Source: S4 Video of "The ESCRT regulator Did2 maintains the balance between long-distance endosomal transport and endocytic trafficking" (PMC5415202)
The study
The authors delete the gene did2 in the plant-pathogenic fungus Ustilago maydis and use live fluorescence imaging of hyphae to ask what Did2 does in endosome transport and in trafficking to the vacuole.

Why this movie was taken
To follow individual endosome signals with less background. The cells express Rab5a, an early endosome marker, fused to three photoactivatable Gfps (Rab5a-paG3), which become fluorescent only after activation. A 405 nm laser activated a region of 5 µm between the nucleus and the hyphal tip, and Gfp was imaged with a 488 nm laser. Two panels: wild type (wt) on top, did2Δ (did2 deleted) below. The images appear in inverted grey, so fluorescence should look dark. The activated region and hyphal tip are not labelled in the frames supplied. Exposure 150 ms; the printed clock is in seconds, from 0 to about 14.4 s. The caption says 150 frames but this file has 97. Scale bar 10 µm.

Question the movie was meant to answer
How do Rab5a-marked signals behave after local photoactivation, and does this differ between hyphae with and without did2?

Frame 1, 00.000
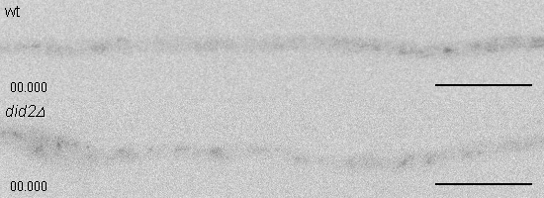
A growing *Ustilago maydis* hypha is a long, polarised cell that depends on microtubule transport between its nucleus and its tip. Other work in this fungus shows early endosomes shuttling in both directions along microtubules, driven by kinesin-3 and dynein and carrying cargo such as mRNAs and ribosomes. The small GTPase Rab5a marks these endosomes. As they mature, ESCRT complexes sort membrane proteins into internal vesicles bound for the vacuole, and Rab5 normally gives way to Rab7. Did2 is known as an ESCRT-III regulator that helps Vps4 dismantle the ESCRT-III polymer, so its loss could disturb maturation and, indirectly, motor attachment. Activating Rab5a-paG3 in only 5 µm of hypha lets endosomes leaving that stretch be followed against a nearly unlabelled cell.

At time zero neither hypha has a distinct, strongly fluorescent segment, so the Rab5a pool looks largely unactivated. Weak signal traces both cells along their length, with a few faint spots, somewhat more clustered at one end of the did2Δ hypha. This is probably autofluorescence, perhaps with a little already activated reporter, so these spots cannot safely be called Rab5a endosomes. One still frame says nothing yet about motility or a difference between strains.

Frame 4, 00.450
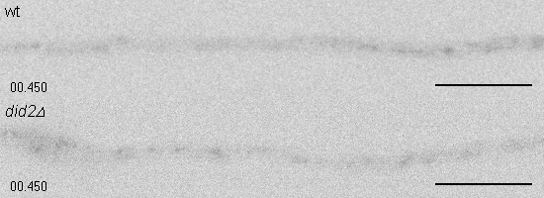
Neither hypha has yet produced a distinct activated Rab5a pool: over these 0.45 s no 5 µm stretch brightens and no signal sets off along either cell. The more persistent faint spots, including the strongest one in wild type and several along the did2Δ hypha, stay where they were. In other work, Rab5a endosomes in this fungus run at roughly 2 µm per second, so a processive one would have moved nearly a micrometre, enough to notice here. These spots are therefore not in steady motor-driven transport, which fits the earlier suggestion of autofluorescence, although paused endosomes cannot be excluded.

The clustered specks at one end of the did2Δ hypha grow fainter and less distinct, but they barely rise above the noise, so this could be slight bleaching or focus and is not evidence of movement. This interval works as a pre-activation baseline, with no strain difference in motility to read yet.

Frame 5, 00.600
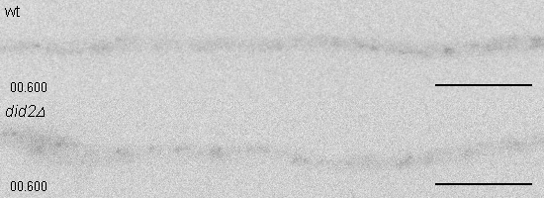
Neither hypha visibly changes its Rab5a signal over this single 0.15 s step: no stretch of either cell brightens as locally activated Rab5a-paG3 should, so both still look unactivated. The strongest spot in wild type and the main spots along the did2Δ hypha keep their places, and the slight changes in the faint signal along the wild-type cell are no larger than frame-to-frame noise.

A Rab5a endosome at the published speed would cover only about 0.3 µm in this time, so this step alone says little about motility. It does extend the stationary record of these spots to 0.6 s, which slightly favours autofluorescent material or paused organelles over steadily transported endosomes. The specks at one end of the did2Δ hypha are about as distinct as before, so their earlier dimming has not visibly continued. There is still no strain difference in transport to read.

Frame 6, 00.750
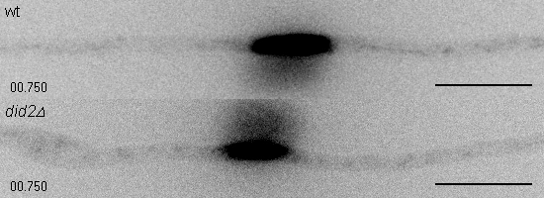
The 405 nm pulse is now striking one stretch of each hypha, probably converting Rab5a-paG3 there. In photoactivatable Gfp generally, violet light alters the chromophore chemically so that 488 nm light then excites it well. A sharply bounded segment appears in a single 0.15 s step in both cells, far too abruptly for endosomes to have gathered there, and this confirms the preceding frames as a pre-activation baseline.

The segment is saturated and a diffuse glow spills outside the cell, where no Rab5a can be, so much of this signal is probably light from the pulse itself. Its extent, about 8 µm in wild type and 7 µm in did2Δ, therefore cannot measure activated Rab5a or compare the strains. Activation should mark Rab5a on endosome membranes and any in the cytosol alike. Beyond the segment, both hyphae keep only their faint earlier signal, with no distinct spot yet leaving it.

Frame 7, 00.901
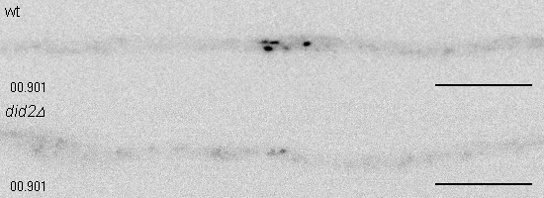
The pulse has ended and left activated Rab5a-paG3 on a few compact structures, most likely early endosomes, since membrane-anchored Rab5a should be punctate. Wild type shows a strong pair lying side by side across the hypha, another strong spot about 4 µm along and a fainter one between. The upper member of the pair is about 1.5 µm long, too long for motion blur at published speeds, so it is probably neighbouring endosomes that are not resolved. Only a slight haze surrounds them; cytosolic Rab5a would still be spread around this segment after 0.15 s, so most of the visible activated pool is probably on membranes.

The did2Δ hypha has just two weak spots about 1 µm apart, near one end of its illuminated stretch. It may carry less Rab5a per endosome, but fewer endosomes there, weaker activation or focus could also explain this in a single cell. All spots lie within the illuminated stretches, so no transport is visible yet. The saturated segment vanished in one step, supporting its reading as pulse light.

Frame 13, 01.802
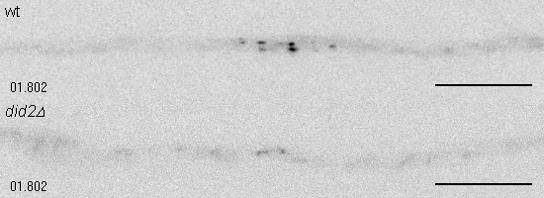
Wild-type early endosomes are now being carried both ways along the hypha, as expected when kinesin-3 and dynein work on the same microtubule array. The strong lower spot runs steadily about 2.5 µm in 0.9 s, while the other strong spot covers 1.5 µm toward it (about 2.7 and 1.6 µm per second). They end side by side, still resolved, perhaps on separate tracks. The elongated upper signal splits: one part runs 2.4 µm away and the rest lags, confirming that it was more than one endosome. A weak spot also heads outward at the opposite end. The outermost spots are now over 9 µm apart, more than the flash's extent, so transport is spreading the activated pool. With the tip unmarked, neither motor can be assigned to a direction.

In did2Δ, one spot holds its place. The other hardly moves for 0.6 s, then shifts about 0.7 µm in the last 0.3 s, fast enough to be the start of a run but too brief to call one. So these endosomes stay put while wild-type ones already run, but 0.9 s in one cell cannot tell a pause from a transport defect. Several wild-type spots also fade, probably through bleaching or focus.

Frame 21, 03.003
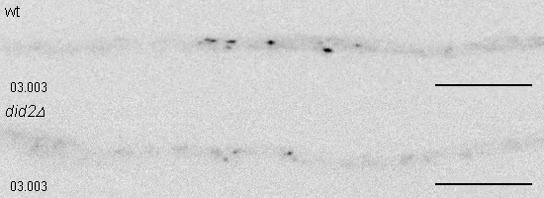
Wild-type early endosomes keep running past one another without stopping. The two strong ones that had come side by side continue in their original directions, one about 3.6 µm in 1.2 s (3 µm per second), the other about 2.3 µm and faster toward the end. Their clean passage weighs against fusion or tethering and fits separate microtubules. Behind the latter, a side-by-side pair and a weaker outer signal all move outward about 3 µm, near 2.7 µm per second; the pair probably shares one motor type on parallel tracks. The outermost signals are now about 15 µm apart, so sustained bidirectional transport is dispersing the activated pool.

The did2Δ hypha now shows a steady run too: the spot that had begun to shift covers about 2.5 µm (roughly 2 µm per second), with a fainter one behind it going the same way. A stronger spot creeps 0.8 µm in the opposite direction. Losing Did2 therefore does not abolish motor-driven movement. Fewer, weaker Rab5a signals remain the clearer difference, still in one cell.

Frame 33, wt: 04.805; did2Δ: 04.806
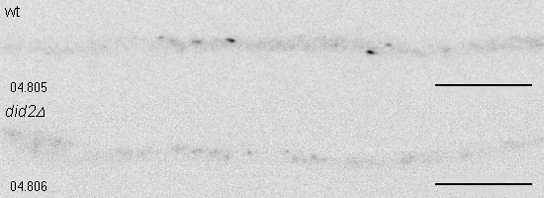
Wild-type early endosomes are still in long, processive runs, so the motors stay engaged and spread activated Rab5a well beyond the flashed stretch. The two strong signals that passed each other move a further 4.4 and 4.0 µm apart in 1.8 s (about 2.5 and 2.2 µm per second). The outermost signal behind the latter covers 5 µm, while its stronger follower slows near the end. A weak endosome ahead of the former stops for about 0.4 s, then runs on about 1.8 µm in front, so speed varies between endosomes sharing a direction. The visible outermost signals now span about 23 µm. One strong endosome dims near 4.2 s and recovers, which bleaching cannot explain; it probably left focus briefly.

In did2Δ, two endosomes now run in opposite directions, so both transport routes work without Did2. The one already running goes on 4.2 µm in 1.8 s, slowing as it brightens between 3.6 and 4.2 s, then speeding up as its signal stretches and dims. The other, so far creeping, sets off near 3.9 s and has gone 2.5 µm by 4.8 s. Both dim strongly but stay traceable, so focus, bleaching or the spreading apart of overlapping endosomes explains this better than loss of Rab5a from the membrane.

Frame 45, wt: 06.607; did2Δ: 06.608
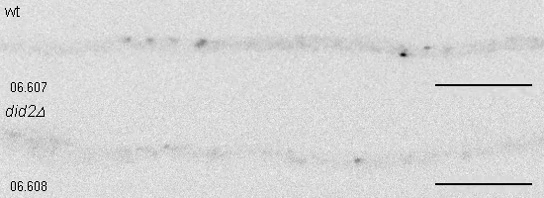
In did2Δ, early endosomes keep up fast runs in both directions, so losing Did2 does not slow the moving motors much. The endosome that had set off outward continues 4.5 µm in 1.8 s (2.5 µm per second), brightening again as it goes, probably by returning to focus. The one running the opposite way advances 2.8 µm and comes to rest by about 6.2 s. A fainter endosome separates from its leading edge near 5.4 s and runs on ahead at about 2.8 µm per second, so that signal held more than one endosome. Another faint one heads inward from beside the outward runner, covering 2.7 µm in 1.2 s; it has either turned back or just become visible.

Wild-type endosomes keep spreading, with the outermost now about 31 µm apart against about 22 µm in did2Δ, although most run more slowly. The two strong ones cover 3.4 and 3.0 µm in 1.8 s (1.9 and 1.7 µm per second). An endosome between the strong one and the outermost nearly stalls while its neighbours continue, suggesting a local change in motor engagement or an obstacle rather than cell-wide slowing. Moving did2Δ endosomes thus match wild-type speeds; their signals remain fewer and weaker.

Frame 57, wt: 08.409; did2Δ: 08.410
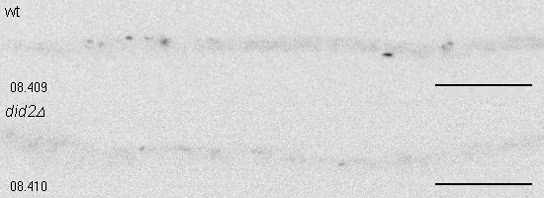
Early endosomes now reverse direction in both strains, and in did2Δ several do so. In other work on this fungus, a turn comes either when dynein binds a kinesin-3-driven endosome or when its kinesin-3 motors hop to an oppositely oriented microtubule (PMC4148197); either would fit here, and the motors are unseen. The strong wild-type endosome that had been running outward advances about 0.8 µm, pauses near 7.2 s, then heads back at about 2.3 µm per second. A weaker one ahead of it pauses too but resumes outward, while a faint one seems to pass both, so this stop is not a cell-wide transport failure.

In did2Δ, three endosomes pause and turn back within about half a second of one another, two of them leading at opposite ends of the labelled stretch. The strongest advances 1.1 µm, pauses, then returns 2.7 µm at about 3 µm per second. One that had rested since about 6.2 s moves 2.3 µm back the way it came, and the faint one ahead of it pauses for nearly a second and starts back too. A fourth runs inward about 4.2 µm without turning.

These turns stop the did2Δ pool from spreading beyond about 24 µm, while wild-type endosomes keep going outward at both fronts, to about 37 µm.

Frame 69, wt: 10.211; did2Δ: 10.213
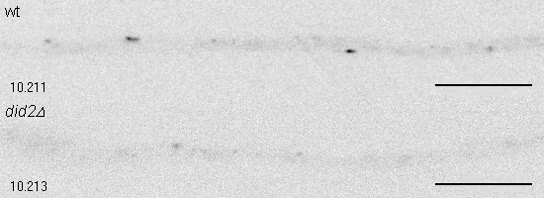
Wild-type early endosomes combine long runs with local stops, so engagement of the transport machinery is probably set endosome by endosome. The strong endosome that reversed earlier keeps going back, about 4 µm in 1.8 s (2.3 µm per second), and from about 9.3 s a fainter signal pulls out just ahead of it, so it was more than one endosome travelling together. Outward runs at both fronts, each covering about 4.2 µm, stretch the labelled pool to about 46 µm. Between them, one bright endosome hovers within about 0.4 µm while another catches up from behind at about 1.7 µm per second. Their signals overlap by 10.2 s, which explains the stronger combined spot; fusion cannot be distinguished from two adjacent endosomes.

In did2Δ, the reversals lead to sustained runs back toward the flashed stretch. The strongest endosome returns a further 4.2 µm (2.3 µm per second). The faint one that turned at the other front covers about 5.3 µm (2.9 µm per second), apparently passing a nearly still endosome on the way. A third runs nearly 6 µm against it. The endosome that had moved back the way it came turns again near 8.7 s and then sits almost still. Fast transport thus continues without Did2, but frequent turns keep these endosomes close to where they started.

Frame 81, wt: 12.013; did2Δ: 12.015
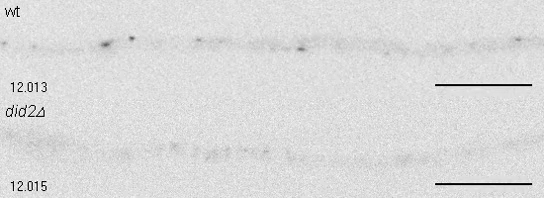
Wild-type early endosomes that travelled or met together now part, so their association was a close pass or shared stretch of transport, not lasting fusion. The strong returning signal splits near 10.4 s: a smaller endosome leaves it and runs steadily the opposite way, about 3.5 µm by 12 s, while the remaining signal, weaker by about 40%, covers 5 µm (2.8 µm per second). Endosomes moving side by side can therefore take opposite directions from the same place. From the combined spot farther along, one small endosome stays almost in place while a more diffuse one leaves at about 2 µm per second, crossing toward the other side of the hypha. Which of them had been hovering is unclear. At the fronts, one endosome advances 4.5 µm and the other about 2.9 µm, stretching the labelled pool to about 53 µm.

In did2Δ, two endosomes continue their inward runs toward each other. The faint one goes about 4.7 µm in 1.5 s (3 µm per second) before it slows and is nearly lost; the other covers 3.5 µm in 1.8 s, slowing. A third sits almost still until about 11.1 s, then begins to move off. Transport persists without Did2 as the signals fade, probably by bleaching.

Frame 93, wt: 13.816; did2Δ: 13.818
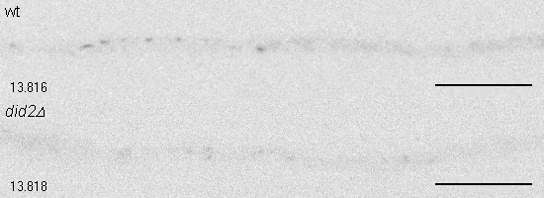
Wild-type early endosomes remain motile 13 s after activation, and neighbours keep changing speed independently. The strong returning endosome covers 4.1 µm at a nearly constant 2.3 µm per second. The small endosome that had stayed almost in place now creeps toward it, 1.7 µm in all and speeding up, as if its motors were re-engaging. The diffuse signal that had left it runs on at about 2 µm per second, then stalls by 13.2 s. It narrows, and a fainter spot appears about 2 µm behind, so it was probably several endosomes close together. The outermost signals pass beyond the imaged stretch, so the pool's spread can no longer be measured.

In did2Δ, faint endosomes still move, although each is hard to see in a single frame. Two run toward each other, about 3.9 and 3.5 µm in 1.8 s (about 2 µm per second), and cross near 13.4 s without stopping. The endosome that had been returning slows, stops by about 12.6 s and stays within about 0.2 µm for roughly a second, while another comes up to it from behind. So near-normal runs and pauses both continue without Did2, inside the region where the activated endosomes began.

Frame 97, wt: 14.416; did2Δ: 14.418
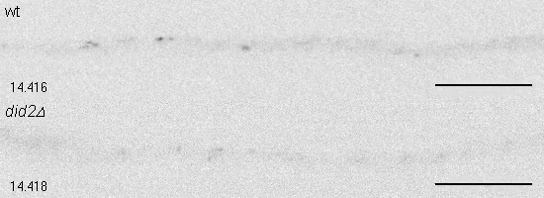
Wild-type early endosomes still run in opposing directions to the end of the movie. The strongest, apparently the returning one, covers 1.5 µm in 0.6 s (about 2.6 µm per second), so its run persists; it brightens, then dims, more likely from focus than Rab5a loss. The small endosome that had been speeding up now moves toward it at about 2 µm per second, supporting renewed motor engagement, while another closes on it from 3 to about 1 µm. Farther along, a trailing endosome catches up with a nearly stalled one, so this stop too is local.

In did2Δ, the two endosomes that crossed keep running apart, from about 2 to 4 µm, each near 2 µm per second, so even these faint signals show normal transport speeds. Overall, bidirectional transport at near-wild-type speed continues in this hypha without Did2. The Rab5a signals are weaker and sparser, and they turn back sooner, so the activated pool stays within about 24 µm while the wild-type pool passes 50 µm. One cell per strain cannot show whether endosomes carry less Rab5a, are fewer, or were less well activated, nor whether the shorter spread is typical.

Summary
Early endosomes in *Ustilago* hyphae carry Rab5a on their membranes and, from other work, travel along microtubules by kinesin-3 and dynein. Until 0.60 s both hyphae showed only faint, stationary signal, probably autofluorescence. The pulse at 0.75 s, mostly seen as laser light, left activated Rab5a-paG3 on compact structures by 0.90 s: several strong ones in wild type, two weak ones in did2Δ. By 1.8 s wild-type endosomes ran both ways, mostly at about 2–3 µm per second. They passed one another and spread the labelled pool over about 23 µm by 4.8 s and 53 µm by 12 s. One strong endosome paused near 7.2 s and ran back to the end (14.4 s), shedding a partner that took the opposite direction near 10.4 s. In did2Δ, weaker endosomes ran one way by 3.0 s and both ways by 4.8 s at similar speeds. Between 7 and 8 s three of them paused and turned back, so the traceable pool reached about 24 µm and then drew in. Faint runs continued to the end.

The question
The movie answers this largely for these two cells. After activation, wild-type Rab5a endosomes leave the flashed stretch in both directions, the longest runs covering about 14–27 µm before turning, leaving view or the movie ending; 1.80–4.81 s and 6.61–12.0 s show this best. In did2Δ, speeds are similar (about 2–3 µm per second), but the best-tracked runs cover only about 8–13 µm and several end in reversal (4.8–10.2 s). So the basic transport machinery works without Did2, while long uninterrupted spread is less evident. Did2Δ also has fewer, weaker Rab5a signals from 0.90 s. With one hypha per strain, weaker activation or focus could cause the dimness, and the shorter runs rest on a handful of endosomes.

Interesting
First, activated Rab5a stays on wild-type endosomes for over 13 s, with little cytosolic haze. Rab5a may exchange slowly with the cytosol. I am moderately sure of the persistence but not of the exchange rate; bleaching a single endosome and measuring recovery, alongside a second membrane marker, would test it.

Second, did2Δ endosomes turn back after shorter runs, although they move as fast as wild type. Fewer active kinesin-3 motors per endosome could cause this; in the authors' companion movies, shuttling kinesin-3 signals look fainter in did2Δ (S5 Video), and constitutively tagged Rab5a shows more nearly stationary signal there (S3 Video). In this fungus a turn can come from dynein binding or from kinesin-3 hopping to an oppositely oriented microtubule (PMC4148197). I am confident of the turns in this cell, not of their cause. Imaging kinesin-3, dynein and Rab5a together, with run lengths from many hyphae, would separate these.

Third, did2Δ endosomes start dim. Each may hold less Rab5a, perhaps because of altered maturation, or activation may simply have been weaker. I am confident only of the dimness in this cell. Constitutively tagged Rab5a, quantified per endosome in many hyphae with a Rab7 marker and a did2-complemented strain, would distinguish these.

